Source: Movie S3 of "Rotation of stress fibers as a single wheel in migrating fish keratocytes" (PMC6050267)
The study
The authors culture keratocytes, the wound-healing cells of fish skin, from scales of a Central American cichlid. They image the actin cytoskeleton in 3D during crawling and ask what stress fibers (contractile actomyosin bundles, lying almost perpendicular to the migration direction) do in migration.

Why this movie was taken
It gives side-on views of one live, untreated migrating cell. F-actin is labelled with Alexa phalloidin introduced by electroporation (grey; brighter means more F-actin). Optical sections were taken by confocal microscopy at 0.5 µm steps, and the 3D recording was repeated every 10 s. Tomographic sections parallel to the x-z plane (z is height) were then made at the left, center and right of the cell body; left and right are separated by 80% of its width. The three stacked panels should be these positions, the middle one probably the center; they are unlabelled. Bright spots include cross-sections of stress fibers. No clock or scale bar; playback is 150 times real time.

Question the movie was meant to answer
Where are the stress fibers in the cell body, do they change position as the cell migrates, and how do the three positions compare?

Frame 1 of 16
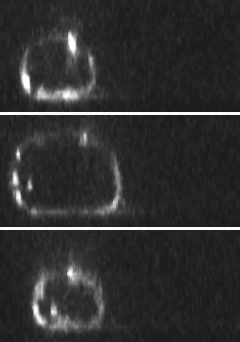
A keratocyte crawls by polymerizing actin in a broad, thin lamellipodium while its rounded cell body, holding the nucleus, travels behind. Stress fibers, contractile bundles of actin and myosin II, run across the body nearly perpendicular to the direction of travel, so these lengthwise slices cut them end-on as spots. Following the spots will show whether the fibers keep their place in the body or circulate around it as the cell advances.

At this moment the body is a tall, domed compartment. F-actin is concentrated in a shell under the membrane around a dark interior, where the nucleus and F-actin-poor cytoplasm presumably lie. The middle section is the largest, as expected through the center, and the flanking sections are smaller. A very faint strip at the substrate extends from one side, probably the lamellipodium, making that side the front. Its dimness need not mean little actin, since preloaded phalloidin may label fast-renewing filaments poorly.

Compact spots, probably stress fibers, lie on the dorsal surface in all three sections and along the presumed rear wall, most distinctly at the center. A few sit just inside the shell. The flanks have more F-actin at the base, perhaps where bundles converge toward adhesions. One frame cannot show whether any fiber is moving.

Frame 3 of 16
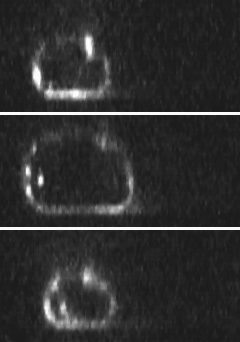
The cell body is crawling forward, and its stress fibers are already shifting around it in a wheel-like sense. Over about 20 s the center section's front and rear walls advance almost equally, so the body translates without much change in shape. Its direction of travel supports the earlier guess that the faint strip marks the front.

At the center, the rear-wall spots climb while the dorsal spot outpaces both walls toward the front and, though blurred, already dips by about a tenth of its height. The bright flank shows much the same pattern: its rear bundle rises, its dorsal bundle gains on the body at nearly constant height, and its basal bright patch lags. The other flank's dorsal spot also gains ground and dips a little, suggesting coordinated movement across the body's width.

Up at the rear, forward over the top and starting down toward the front is what rolling would produce, as reported for keratocytes in other work (PMC12582641). Cortical flow carrying the fibers around a non-rotating interior could look similar, although the spot inside the center section's rear wall also rises. A descent along the front wall itself, and a full circuit, are not yet visible.

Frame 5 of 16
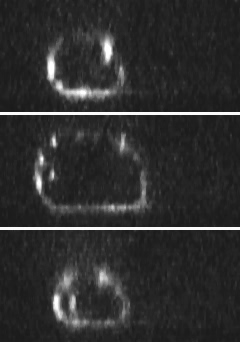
The stress fibers keep circulating, and two more parts of the circuit now appear. On the flank with the brightest bundles, the dorsal bundle still gains on the body but has begun to tip slightly down toward the front. At that flank's rear corner, a basal patch lags behind the advancing body and lifts off the substrate toward the rear wall. The bright patch mid-base advances only about half as far as the body, so it drifts rearward within the cell.

At the center, the wall spots climb and the uppermost rear spot rounds onto the dorsal side, while the front dorsal spot stays nearly level as it outpaces the body. The spot inside the rear wall also rises, though less than its cortical neighbors, and its counterpart in the other flank rises too. Slower motion closer to the axis would fit a body turning as a unit, probably better than a thin flowing cortex, but both inner spots lie near the rear, so the core's rotation remains unproven.

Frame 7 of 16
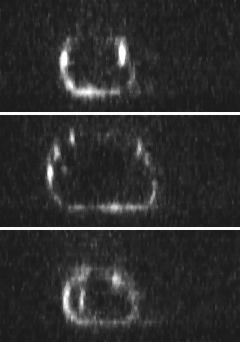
Descent toward the front is now clear in all three sections while other stress fibers still climb at the rear, so rise, forward passage and descent are all in view. At the center, the leading dorsal spot gains on the advancing body and dips over its front shoulder, and a weaker spot just below it also sinks. Both flanks' front dorsal bundles tip downward by similar amounts, so the circulation appears coordinated across the body's width. No single fiber has yet gone all the way round.

At the base, the center's brightest patch stays almost fixed to the substrate as the body passes over it, and the bright flank's patch advances only about half as far as the body. Basal actin held by adhesions while dorsal actin moves forward is what a wheel-like body would show, probably with some slip. The center's inner spot still rises but fades, perhaps leaving the section plane or disassembling. Over the first 60 s it has climbed a little over half as far as its neighbors on the wall, the smaller movement expected closer to the axis of a body turning as a unit, though one fading spot cannot prove it.

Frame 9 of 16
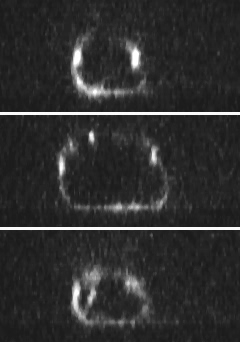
The stress fibers keep turning as a set, and the center section now gives a similar displacement all round the body. Rear-wall fibers climb, the uppermost rear fiber gains on the body along the top, and the front fiber sinks along the front shoulder. The brightest basal F-actin falls behind, covering only about a third of the body's advance. Matching rim motion at roughly two-thirds of the body's advance would suit rolling with some slip, assuming height and length are drawn to the same scale.

The center's inner spot is gone, so it no longer informs on core rotation. The flank with an internal streak offers better evidence: the streak was nearly upright and now leans forward, its top advancing more than its bottom. That is the same rotational sense as the cortex, although shear or a changing oblique cut through the fiber could also tilt it. Both flanks' front bundles sink further, with that flank's becoming diffuse, perhaps spreading or loosening.

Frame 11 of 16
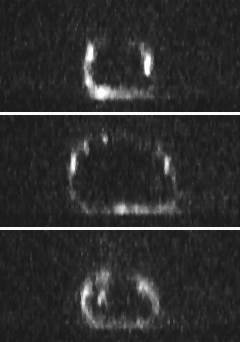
The stress fibers are still circulating as a train rather than drifting independently. At the center, the two rear-shoulder fibers both gain on the body along the top with their spacing nearly unchanged, the rear-wall fiber keeps climbing at about its earlier pace, and the front fiber sinks further along the front shoulder with a fainter one following. Their order is kept, as expected if all ride on the same turning structure. The uppermost fiber dims, perhaps disassembling or leaving the section.

In the bright flank the rear bundle climbs and the front bundle sinks. In the other flank the rear bundle rises only slightly, and the brightest front F-actin holds its height while a continuous band now reaches down the front wall from it, which tempers the idea that its bundle was loosening. The center's basal patch again moves much less than the body, so adhesion probably still holds it. Its brightening probably only reflects a change in how the 0.5 µm sections meet the substrate, since the base shifts in height in all three sections together.

The internal streak has shortened to an almost upright spot keeping pace with the body. Its earlier tilt therefore did not continue, weakening that tilt as evidence for core rotation.

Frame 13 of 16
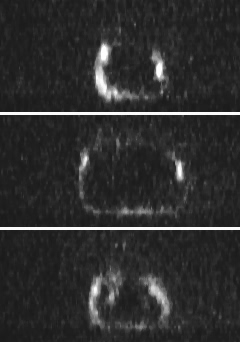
The stress fibers keep circulating, and the brightest flank now best shows the passage from base to rear wall. Its bright basal F-actin dims and falls behind the advancing body, so the rear corner catches up with it. The patch just above, on the lower rear wall, stays bright and becomes the brighter of the two. That wall patch can be followed in every frame from the base near the rear corner at the start to about a quarter of this flank's height now. Basal bundles therefore probably peel off adhesions here and join the climbing set one after another, although the two patches touch and each could hold several fibers.

At the center, the main rear fiber rises while the front fiber sinks, and the bright flank's front bundle sinks too. The other flank's front F-actin moves forward with little change in height. The center's two dorsal fibers still move forward but have become very faint while the wall fibers stay bright. Uniform bleaching alone would not do that; local disassembly or departure from the section could.

The internal spot rises only slightly in this interval. Measured from the substrate, however, it has climbed about a third of that flank's height since the start, at a nearly constant distance from the rear wall, so something inside the cortex is probably rising with it.

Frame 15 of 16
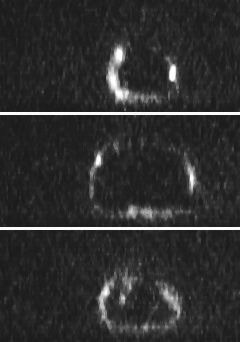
The stress fibers still travel forward over the body, but movement is now clearer at the front than at the rear. At the center, the front fiber sinks to about mid-wall and lengthens along it, perhaps spreading out or becoming more obliquely cut. The main rear fiber gains on the body but stays nearly level. It may be turning onto the dorsal shoulder, or slipping locally. The pause may also be only apparent, because its usual climb in such an interval is about one 0.5 µm optical section.

The bright flank shows a similar imbalance: its front bundle sinks modestly, while its upper rear bundle moves forward without rising. Its bright rear corner now keeps pace with the body, perhaps because basal F-actin continues to gather there as the wall arrives. Just above it, the patch on the lower rear wall still edges upward, so the passage from base to wall probably has not stopped.

The other flank's front F-actin sinks along its wall, agreeing with the rest. Its internal spot again advances with the body and hardly changes height, adding nothing new on core rotation.

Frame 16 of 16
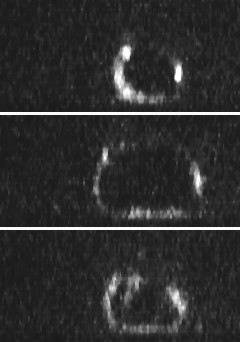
The stress fibers end the recording still circulating, and the climb at the rear resumes. At the center, the main rear fiber rises clearly while advancing slightly more than the body, as the front fiber sinks a little. The previous interval's level rear motion was therefore probably a brief irregularity or section-height noise, not a stop. Rear bundles climb in both flanks as well.

The center's basal patch again moves much less than the body, consistent with adhesion. In the bright flank, the lower rear-wall patch lags slightly and lifts, renewing support for basal bundles joining the rear wall, while the front bundle mostly travels with the body.

Over the movie, stress fibers lie mainly at the body's periphery and move up the rear, forward over the top and down the front at all three positions, though unevenly. This fits rolling with slip, but no fiber was followed full circle. The internal streak, again leaning forward, also rises in this interval; since the start it has climbed over a third of its flank's height, nearly as far as the rear-wall bundle beside it. That favors turning of more than the cortex, but a single streak near the rear wall does not exclude flow around a non-rotating core.

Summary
A keratocyte advances by actin polymerization in its thin lamellipodium, while stress fibers, contractile actin–myosin II bundles, cross the trailing cell body. Here the body moves about four-fifths of its own center length in 150 s and keeps its domed shape, and its fibers circulate around its periphery.

In the center, the lowest rear-wall fiber (0 s) climbs to the rear shoulder by 150 s. An upper rear fiber moves onto the dorsal side by 40–80 s, then fades. A front dorsal fiber outpaces the body, starts to dip within 20 s, rounds the front shoulder by 80 s and sinks to mid-wall by 150 s. Basal F-actin lags behind the body, probably because adhesions hold it. At the bright flank's rear corner, a basal patch passes onto the rear wall and climbs to over a third of the flank's height.

Both flanks show the same rise at the rear and descent at the front. This fits a body that rolls with slip. Other work reports that keratocyte membrane proteins and nuclei turn too, more slowly than the stress fibers, and that bodies without stress fibers do not rotate (PMC12582641). In this movie, flow of the cortex around a non-rotating core remains possible, though an internal streak that rises with the rear wall argues against it, and what drives the motion cannot be seen.

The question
The movie answers clearly that stress fibers lie mainly at the periphery of the cell body and change position during migration. They climb the rear, move forward over the top and descend the front. Frames 1, 5 and 9 show this best in the center, and frames 13 and 16 show the later front descent.

The three positions agree in direction. The flanks are smaller, one has much brighter bundles, and the other keeps an internal streak. The answer is partial for a complete rotation: no fiber is followed full circle, and passage from front wall to base is not seen. Passage from base to rear wall is seen as one continuous patch in the bright flank, which may hold more than one fiber.

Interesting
1. The front fibers turn through broadly similar angles in all three sections, roughly 65–80° over the movie if height and length share a scale, although the flanks are smaller; the main rear fibers turn about 40–60°. The body may turn as one mechanically linked unit, with more slip at its flanks. The bright flank's rear wall also advances about 30% farther than the other flank's, with the center between, so the cell may be turning toward the dimmer side, or drifting sideways through the sections. Other work proposes that uneven stress-fiber contraction steers the cell by uneven rolling (PMC12582641). Confidence is moderate for the angles, low for turning. Tracking whole fibers in 3D alongside labelled nuclei, and comparing cells that turn left, turn right or go straight, would test this.

2. The center's rear wall starts with three spots but ends with one at the shoulder, and no distinct spot replaces those below. Fiber supply may be intermittent, or preloaded phalloidin may miss new fibers. Confidence is moderate for the pattern, low for the cause. Longer imaging with Lifeact and labelled myosin II would separate these.

3. One flank's internal streak stays at a nearly constant distance from the rear wall but climbs over a third of the flank's height, nearly as far as the rear-wall bundle. The center's inner spot also rose, a little over half as far as its wall neighbors, before fading. Turning may therefore reach inside the cortex. The streak could be a fiber beside the nucleus, a membrane fold or an obliquely cut bundle. Confidence is moderate for the rise, low for the identity. Nuclear and membrane labels, with finer z steps, would identify it.

